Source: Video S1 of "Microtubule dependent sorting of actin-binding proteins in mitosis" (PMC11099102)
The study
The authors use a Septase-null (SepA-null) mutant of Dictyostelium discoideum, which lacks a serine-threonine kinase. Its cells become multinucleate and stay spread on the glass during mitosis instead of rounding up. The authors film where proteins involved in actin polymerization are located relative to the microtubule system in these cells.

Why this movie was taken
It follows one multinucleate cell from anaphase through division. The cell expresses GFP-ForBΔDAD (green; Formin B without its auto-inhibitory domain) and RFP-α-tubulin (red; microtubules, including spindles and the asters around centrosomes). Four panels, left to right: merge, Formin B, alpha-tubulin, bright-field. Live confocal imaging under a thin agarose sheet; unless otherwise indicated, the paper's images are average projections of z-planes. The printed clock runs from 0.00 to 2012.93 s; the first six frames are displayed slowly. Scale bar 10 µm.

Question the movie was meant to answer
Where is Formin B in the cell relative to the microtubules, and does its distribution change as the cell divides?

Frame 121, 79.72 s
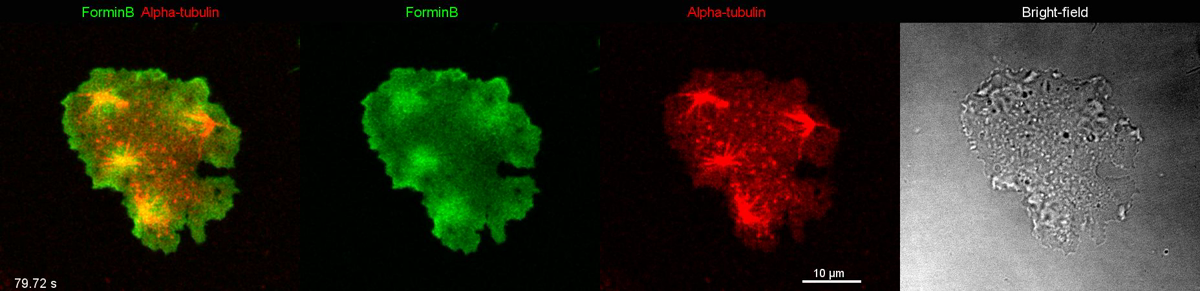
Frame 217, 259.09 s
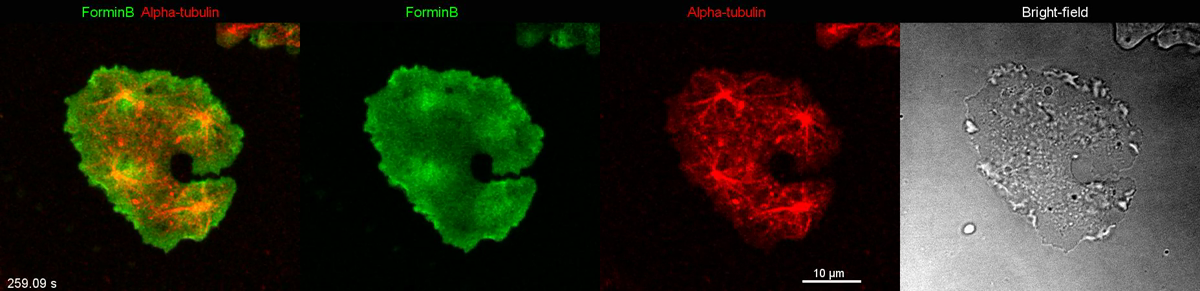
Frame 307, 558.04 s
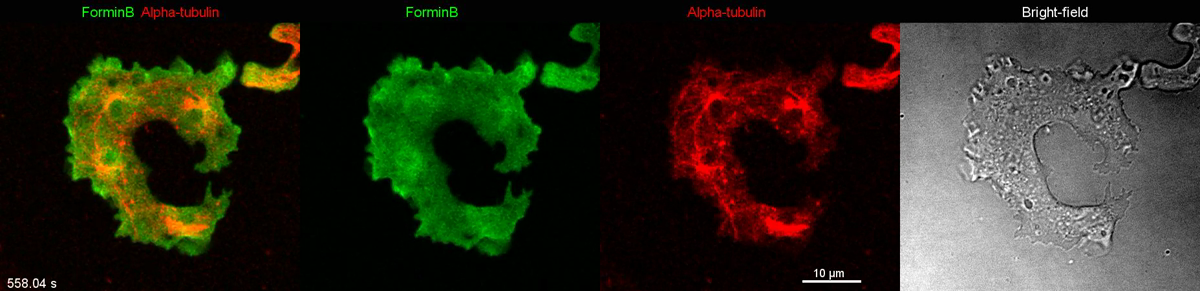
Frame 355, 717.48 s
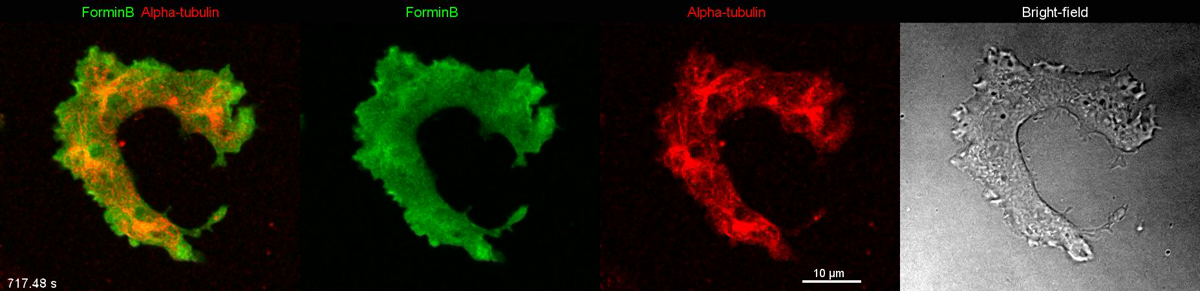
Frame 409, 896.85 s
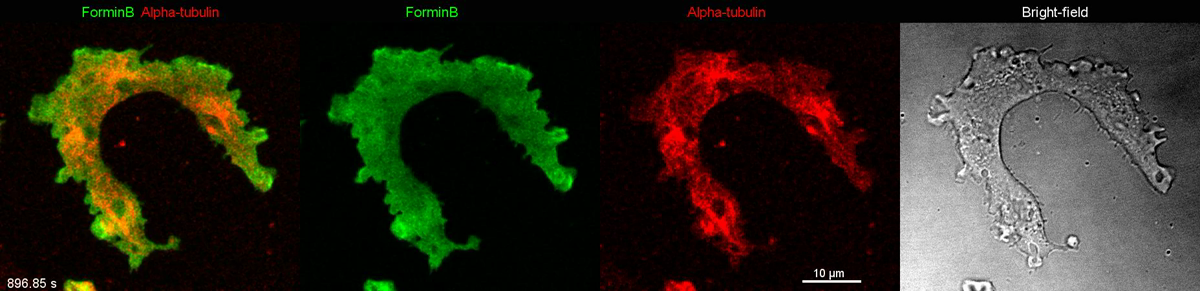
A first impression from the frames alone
Formin B leaves the asters although their microtubules persist, and then favours protruding lobes. Seen: the clouds weaken from about 80 s and are barely above cytoplasm by 717 s, while microtubule arrays stay distinct or become longer. Formin remains or brightens on outer lobes. Inference: microtubules alone do not recruit active Formin B. A mitosis-limited permissive state, for example a cell-cycle kinase or small GTPase activity, may be needed, followed by a switch to protrusion. Because the construct lacks its DAD, the timing cannot come from relief of DAD auto-inhibition.

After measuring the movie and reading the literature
Formin B leaves asters while their microtubules remain
In two giant mutant amoeba cells the actin-building protein Formin B faded from all ten zones around centrosomes while most of the microtubule signal stayed, as the paper already reports, but I found no matching lasting gain along the cell edge.

Not tested by these movies: which signal controls ForB. There is no kinase, GTPase, cell-cycle or volume marker and no arrested cell. And one measurement went against the finding: no lasting gain of ForB along the cell edge was found in 3 of 3 cells.

In late anaphase Formin B (ForB) lacking its auto-inhibitory domain forms clouds around the centrosomes of multinucleate Septase-null cells. The clouds fade at 10 of 10 asters in the two cells followed through division. In the main cell the ratio to the interior falls from 2.70 to 1.77 at 259 s and 1.33 at 717 s. All four asters exceed a random-position control at 259 s, none at 458 s and one at 717 s. In S2 six of six fall, from a mean of 2.12 to 1.12 in 205 s, although only three of six cleared that cell's noisy control at 0 s and five of six at 34 s. S3 is partial: three of four fall, and three of four are still above control at 375 s.

Microtubules remain, but not unchanged: tubulin at the same points fell by 7-12% in the main cell and 3-22% in S2. The loss begins by 40-60 s, earlier than the reader's 80 s. Bleaching does not explain it; green total falls 13% in the main cell. Thickening contributes, at most 1.27-fold there.

The border is ForB-rich from the start (1.19), rises briefly to 1.38 and is 1.02 at 717 s. Relative to tubulin it falls in the main cell and S2 and is flat in S3. Bright lobes are seen, but 'retained', the paper's word, fits better than a switch.

Inference: visible asters are not sufficient to hold ForB, and binding is limited to a stage of mitosis. In the main cell dark nuclei become clear as the clouds fade. The strongest rival is that changing arrays lose contact with the ventral membrane, where TIRF places ForB; z-projections cannot tell.

The source paper (PMC11099102) already states the loss for this very cell and for S2, calls the accumulation transient, infers a continuously elicited signal and discusses RacB; Figs 1 and 2 show it. All eight figures and the supplement were opened. Outside it, the nearest opened work is transient centrosomal actin at HeLa mitotic exit. What remains new is a time course and the missing border-wide gain, in two full cells and one partial one. Interest is low.

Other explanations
1. Aster geometry: compact stars become a longer, finer network, so ventral contact may be lost with no change in ForB competence. For: shape change coincides, and tubulin at the centrosome falls by 3-22% at 10 of 10 asters in the two full cells. Against: the tubulin drop is far smaller than the ForB drop. Cannot be tested, because the movies are z-projections. 0.25; it may also be how a permissive state ends.
2. Thickness dilution in an average projection: real (interior 77 to 98 in main, 113 to 137 in S2) and may explain part of the S2 loss. In main it gives at most a 1.27-fold change against a two-fold ratio loss; absolute disc signal fell from about 208 to 130 (my arithmetic). Sole cause 0.07.
3. Competition from edges and cups: border briefly higher at 60-219 s, but it does not keep rising as the asters empty. Sole cause 0.05.
4. Bleaching or display: green total nearly kept in main. 0.02.
5. Moving asters outrunning clouds: explains single dips at 40 and 80 s, but the 3-µm search still falls. Sole cause 0.01.
DAD point: relief of the construct's own DAD inhibition is excluded by design, but untagged full-length ForB is probably present and formins dimerise (established knowledge), so indirect effects are open.

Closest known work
PMC11099102 (source; opened): nearest. Same loss and retained protrusion signal, in words and images. Left as new: only a time course with a random-position control and the lack of a sustained border-wide gain, in 2 full cells and 1 partial.
PMC9016623 (opened, passages): same mutant; myosin II and cortexillin depleted at asters, short-lived actin patches there, actin most abundant in protrusions; ForB not the subject.
PMC7349700 (opened, passages): unilateral furrows in multinucleate cells; no passage found for 'formin'.
PMC6545563 (opened, passages): HeLa actin gathers transiently at centrosomes at mitotic exit by WASH/Arp2/3 and can be triggered by Cdk1 inhibition; differs in nucleator and organism.
PMC8065111 (opened, passages): HeLa astral microtubules switch DIAPH1 off at anaphase poles; opposite sign.
PMC12676778 (opened, passages): Dictyostelium myosin-1C/1D leave as spindle microtubules disassemble; here arrays persist.
Itoh & Yumura (MiDASes) and Körber et al. (ForB/RacB) are known only through the source; not found in searches 18, 28, 30, so not opened.

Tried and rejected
Automatic aster detection picked bright dots and crossings; replaced by hand placement. The strict disc misreads lagging clouds (40, 80 s; S3), so a 3-µm search with a random-position control was used, and now run for all three ForB movies. That control is wide in S2 (3 of 6 asters above it at 0 s) and in S3 at 0 s (2 of 4), because it includes bright borders and lobes. Exponential time constants depend on the baseline (about 190 s with free plateau, 323 s with plateau 1, about 1010 s for S3), so they are not compared. The switch to protrusion was tested by border/interior, absolute border and border ForB/tubulin; none rose lastingly. RFP-tubulin is an imperfect thickness marker, and whole-border averages can hide small fronts and cups. Later main-cell borders include the concave furrow edge; the convex-only border stops at 717 s.

